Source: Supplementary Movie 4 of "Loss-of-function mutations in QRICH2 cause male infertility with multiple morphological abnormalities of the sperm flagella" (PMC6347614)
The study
The authors study QRICH2 in infertile men and in Qrich2 knockout mice made with CRISPR-Cas9 (C57BL/6J embryos). They compare sperm from mice of different Qrich2 genotypes by light and electron microscopy and by computer-assisted sperm analysis, and test what the protein does in sperm.

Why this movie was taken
It shows sperm from wild-type mice, as the reference for a companion movie of sperm from Qrich2 knockout males. Epididymal sperm were collected into HTF medium, incubated at 37 °C for 10 min, loaded onto a chamber slide and recorded under a phase-contrast microscope. There is a single panel, in grey tones, with no fluorescent marker; contrast comes from phase optics only. The description gives n = 4 wild-type mice. The file has 61 frames of 320 by 240 pixels. Frame interval, total real time, magnification and scale are not given, and no clock or scale bar is printed in the first or last frame.

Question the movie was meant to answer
How many sperm are in the field, what do they look like, and how, if at all, do they move?

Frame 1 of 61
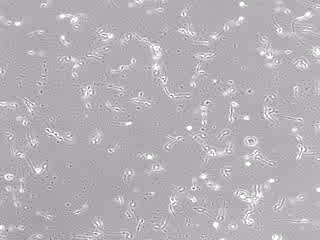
Mature mouse sperm fill this chamber, each a self-propelled cell built around one flagellum. A compact, hooked head carries the condensed DNA and acrosome. Behind it, the midpiece wraps the 9+2 axoneme in mitochondria, and the longer principal piece encloses it in a fibrous sheath that anchors glycolytic enzymes and signalling proteins. Dynein arms use ATP to slide neighbouring microtubule doublets, and the axoneme converts that sliding into bends that travel toward the tail tip. Sperm are stored nearly quiescent in the cauda epididymis; in other work, bicarbonate and calcium in media like HTF raise cAMP and switch on vigorous beating. These wild-type cells set the reference for sperm number, form and swimming against which loss of Qrich2 will be judged.

The sperm are abundant, with many dozens spread across the field and a few touching or overlapping in clusters. Many heads carry an attached tail, some straight and some curved, as expected of flagella caught in mid-bend, though one frame cannot separate beating from a fixed bend. Blurred, bright heads probably belong to cells at other depths. Tails often look short, but compression hides their thin distal parts, so that is not evidence of stunting. The few ringed, rounded bodies may be non-sperm cells.

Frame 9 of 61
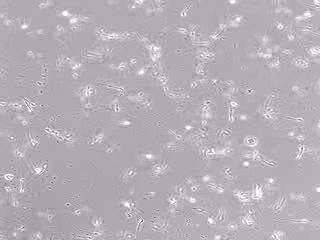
The flagella of many of these sperm are beating, which settles what the first frame left open: the curved tails there were not all fixed bends. One sperm left of the central chain of cells bows from nearly straight into a clear curve and then opens again, while its head stays in nearly the same area. Such reversal fits dynein activity alternating between opposite sides of the axoneme.

Beating does not always become travel, but in one cell it probably does. A bright, out-of-focus head leaves that chain and covers about three quarters of a visible sperm length (head plus midpiece), while most loose heads barely move. A few others shift in differing directions and the round, ringed body stays put, so stage drift is not the cause, and gentle flow alone explains this head poorly. Its tail is not resolved, so thrust is inferred. Other sperm change shape in place, probably tethered by the head to glass or neighbours, and several straight ones hardly change. Wild-type motility is therefore mixed here. Smeared tails fit rapid beating, but compression prevents measuring the waveform.

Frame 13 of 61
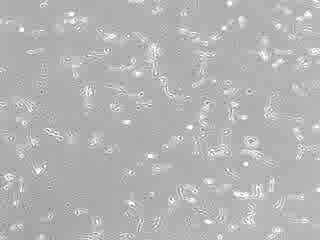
Several wild-type sperm go on beating against heads that stay nearly fixed, so flagellar work turns into pivoting rather than travel. Left of the ringed, rounded body, one sperm first points its straight tail up and away. The tail then blurs into a fan and ends nearer level, with the head barely displaced. Below that body, a second sperm tightens a sharp bend and then opens into a straighter line. A tethered cell would behave this way as dynein bends its axoneme.

One strong bend does not establish hyperactivation, which in other work develops with calcium entry through CatSper and usually longer capacitation than ten minutes.

The blurred head that left the central chain keeps moving the same way, more slowly than before, by about a fifth of a visible sperm length while loose heads nearer the ringed body scarcely shift. That excess favours active swimming over drift, though uneven flow is not excluded. Some straight sperm remain unchanged, keeping motility mixed. The blockier current frame hides fine tails, so their apparent disappearance is not evidence of stopping or loss.

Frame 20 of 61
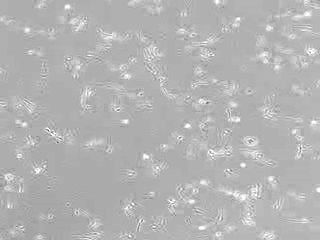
Fluid probably carries some loosely suspended sperm, while the fastest are likely adding flagellar thrust. Several bright, out-of-focus heads, including one just below the ringed body, creep a tenth to a fifth of a visible sperm length in the same direction while that body stays put, which favours a gentle current. The head that left the central chain covers about half a length the same way and slows as it comes beside two other sperm. A uniform current would not carry it several times as far and then let it slow, so swimming is more likely, though flow can differ with depth. One head near the upper left moves the opposite way before slowing.

Beating is clearer in cells that stay in place. One sperm left of centre changes from a compact form to a stretched, sideways one late in the interval, and a cell in the cluster below the ringed body comes to extend an oblique tail. Dynein-driven bending or rolling could do both. Beside the forked group, one long tail barely changes, so that cell may be stuck or inactive. No sperm visibly crosses the field.

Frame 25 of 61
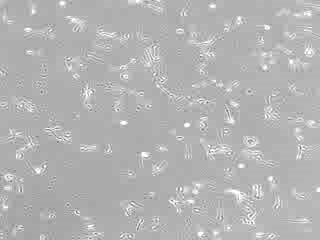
Dynein-driven bending keeps reshaping several sperm without carrying them away. In the cluster below the ringed body, the cell that had extended a long oblique tail draws it toward level, and it ends shorter and curved while the cell holds its place. That return favours repeated flagellar bending over a lasting change of posture, though rolling or tilting out of focus could also shorten the tail. Left of the ringed body, a sperm lying straight becomes compact and smeared partway through, then partly re-extends. A short upright sperm above it tilts and lengthens as a bright head moves in against its lower end.

Loose bright heads mostly keep their earlier shared direction but at unequal rates. The one just below the ringed body covers about a tenth of a visible sperm length, the head reaching the upright sperm about three times that, and the one that left the central chain almost halts. Flow differing with depth, thrust in some cells, or contact with neighbours could explain this. No sperm crosses the field. The forked group's long tail persists until the last frame, where re-encoding breaks it up, so its fading says nothing about that cell's motility.

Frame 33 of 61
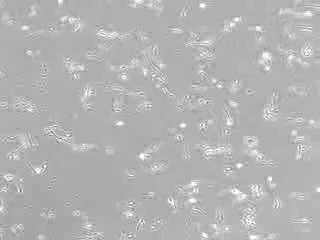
Flagellar work in these wild-type sperm still goes mostly into bending and turning in place. In the cluster below the ringed body, the cell with the curved tail straightens, swings it nearly level and then tilts it again while keeping its place, which strengthens the case for repeated dynein-driven bending. Left of centre, another sperm compacts and then stretches sideways toward its neighbour. The upright cell up and right of the ringed body shows a longer tail by the end, though tilting into focus could do that without a new bend.

Farther above, several dim heads become one compact, bright group around a nearly fixed lower head. They probably drifted together or into focus; lasting adhesion is not shown.

Loose bright heads keep moving the same way, but two near the top cover nearly half a visible sperm length, two to five times the distance of those near the centre. Faster flow at their depth, or added swimming thrust, could explain that. A V-shaped cell or pair at the lower left keeps its angle, so motility remains mixed.

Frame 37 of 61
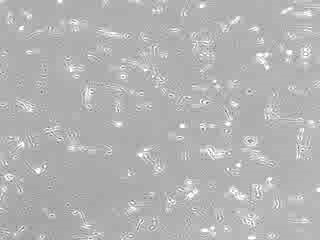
Dynein-driven bending keeps changing the posture of sperm that barely leave their places. Left of the ringed body, a sperm lying nearly level becomes compact midway, then shows a steep oblique segment beside its level part, as a flagellum bending or rolling near a held cell would. Left of centre, a compact cell lengthens progressively upright. In the cluster below the ringed body, the repeatedly bending cell shortens and stretches obliquely again, adding to the evidence for recurrent bending.

Near the lower centre, a bright head gains an oblique link to the hazy patch below it over the last frames, probably its own tail swinging into view, though a neighbour's tail could overlap. Re-encoding sharpens the final frame, so tails crisp only there are not new beats.

The compact group near the top loosens around its fixed lower head, which argues against firm adhesion. Loose heads creep only slightly, the V-shaped cell stays unchanged, and no sperm clearly progresses.

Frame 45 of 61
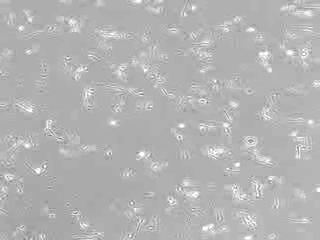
The clearest wild-type activity is still flagellar bending or rolling in sperm that hold their places. At the right, a bright head at the top of an upright cell swings aside, returns over it and swings aside again, one cycle in about six frames, a rhythm it has kept since the start. Its return against the drift rules out simple carriage by fluid; a beating flagellum probably swings it. The upright cell up and right of the ringed body leans over gradually and ends with an oblique shape folded near its base, which supports my earlier reading of real movement there over focus alone. Far to the left, a sperm lying obliquely raises one end steeply while the other stays low. Left of the ringed body, a cell lifts an oblique part midway, then becomes compact and level again.

The oblique link between the bright lower-central head and its hazy neighbour opens, returns and is lost again, which fits a swinging tail better than lasting attachment, though compression may add gaps.

Left of centre, a hazy sperm travels about half a visible sperm length toward the far-left cell, roughly twice as far as the bright loose head nearest it. It moves with the drift, so thrust is probable rather than proved. The V-shaped cell keeps its angle.

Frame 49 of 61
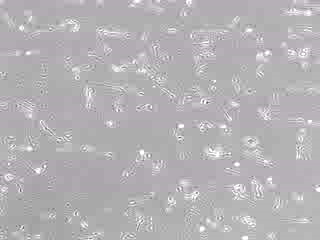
Flagellar bending or rolling again reverses posture in sperm that hold their places. Far to the left, the sperm that had raised one end steeply swings it outward step by step and straightens into a long oblique line. This recovery fits alternating dynein activity better than a fixed kink, though rolling could contribute. In the bright group well above the ringed body, a tail that curved to one side sweeps beneath nearly fixed heads to the other, as expected of a tethered beating cell. At the right, the bright head comes back over its upright cell, completing another of its regular swings.

One wild-type sperm is probably swimming slowly forward. Beside a short upright sperm left of the cluster below the ringed body, a hazy cell swings to one side in a bright flash, about a quarter of a visible sperm length beyond its last flash on that side, nine frames earlier. It advances against the direction of the loose heads, so that drift cannot be carrying it.

The lower-central head regains its link, but the opposite-side segment appears only in the re-encoded last frame, so a swing is uncertain. The V-shaped cell stays unchanged, and loose heads creep slightly.

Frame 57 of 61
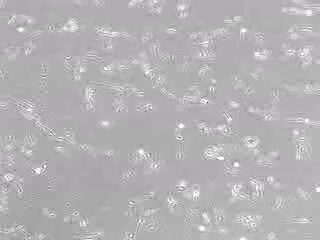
Several wild-type sperm keep bending or rolling their flagella while staying near their places. Below the ringed body, a tail that pointed down and away loses its long oblique form, then reappears tilted up the other way. Such a reversal fits dynein-driven bends alternating from side to side, although another overlapping tail could contribute. Up and right of that body, the compact upright cell spreads into an angled shape, with a bright end reaching sideways while its lower part stays put. Left of the body, a hazy cell or cluster resolves into several strands, probably through rolling or a change of focus.

At the right, the head above the upright cell swings aside, comes back and swings aside again, still about one cycle in six frames. Far left, the oblique tail appears to join the group above it, but compression may simply have hidden a continuous or overlapping flagellum.

The hazy cell near the short upright sperm keeps swinging to alternate sides of its path and gains a further two fifths of a visible sperm length against the drift, as a rolling or yawing, progressive sperm would. Loose heads creep as before, and the V-shaped cell hardly changes.

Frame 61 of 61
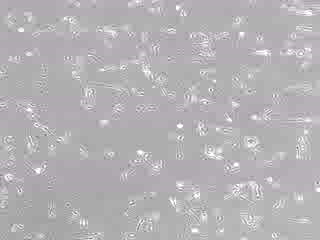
These wild-type sperm end the sequence still bending or rolling largely in place. At the right, the bright head above the upright cell swings back over it, against the drift that loose heads still follow. This is one more return in a regular cycle, which makes a head swung by a flagellum, either its own or one attached to it, the best explanation. Left of the ringed body, a bright cell or cluster turns from a broad, level shape into a strong curve while holding its place, as dynein-driven bending would produce. Well above the ringed body, a faint strand lengthens obliquely between dim cells, but a tail rolling into focus could do the same. Near the short upright sperm, the hazy cell flashes again farther along its path against the drift. The V-shaped cell stays unchanged. The last frame's re-encoding breaks up fine tails, so their loss is not arrest.

As a reference, the movie shows abundant sperm, many with tails and active bending, and a few that make slow headway among many held in place. Without a time scale, it cannot give beat frequency in hertz or speed, and hidden distal tails prevent judging full flagellar form. Any Qrich2 effect needs the knockout comparison.

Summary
Each sperm is a flagellum-driven cell. Mitochondria in the midpiece and glycolysis along the principal piece supply ATP, and axonemal dyneins use it to slide microtubule doublets and bend the tail. This mechanism is known from other work; the movie shows only its output. Real times are unknown, so I give frames.

In frame 1, abundant wild-type sperm lie at several depths, some overlapping, many with visible tails. By frame 9 some flagella bend and reopen. From frames 13 to 37, held sperm pivot, fan their tails and change posture, notably in the cluster below the ringed body, where one cell bends repeatedly. From frames 45 to 49, a far-left sperm with one raised end straightens. Throughout, a head at the right swings over an upright cell and back about once every six frames.

A few sperm also travel. One head leaves the central chain and covers about one and a half visible sperm lengths (head plus midpiece) by frame 20, then nearly halts beside two others. A head at the top edge moves steadily for about three lengths over the whole movie. From frames 38 to 60, a hazy cell near a short upright sperm advances most of a length against the common drift, swinging to alternate sides. Most loose heads creep in one shared direction while the ringed body stays put, so gentle flow probably carries them. The V-shaped cell keeps its angle. No sperm crosses the whole field.

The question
The movie answers it partly. Number is fairly clear: frame 1 shows many dozens of sperm, perhaps about a hundred, but overlap and blur prevent an exact count or a concentration. Form is partly answered: frame 1 shows compact heads with straight or curved tails, but head hooks, midpieces and full tail length are not resolved, and compression worsens later frames. Movement is clear in kind: many sperm bend or pivot in place (frames 9, 13, 25, 33, 49), some stay still, loose cells creep (frames 20, 33), and a few make headway. The cell moving against the drift is the best case for progressive swimming; those moving with it may be partly carried. The clearest swing lasts about six frames, but speed and beat frequency in real units cannot be measured, and a slow frame rate could make a beat look slower than it is. The effect of Qrich2 loss requires the knockout movie.

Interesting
First, many flagella bend without carrying the cell forward. Heads may stick to glass, reducing apparent progressive motility; other work reports mouse sperm loosely tethered at the base of the head even in albumin-containing medium (PMC4354980). I am fairly sure of the in-place bending, less sure of its cause here. Comparing plain with albumin-coated or deeper chambers, at high frame rate, would test tethering.

Second, travelling, pivoting and apparently still sperm share one medium. They could differ in epididymal maturity, energy supply, adhesion or viability; stillness could also be hidden tail movement. I am moderately sure of the heterogeneity. Single-cell tracking with a viability dye and mitochondrial-potential dye, followed by bicarbonate or a cAMP analogue, would separate dead cells from quiescent, activatable ones.

Third, the head at the right leaves its upright cell and returns about ten times, at nearly even intervals, against the drift on each return. A beating flagellum probably swings it; I am fairly sure of the rhythm, but not whether the flagellum is its own or belongs to an attached sperm. Higher-resolution imaging through depth with differently labelled sperm would show whether the cells are joined.

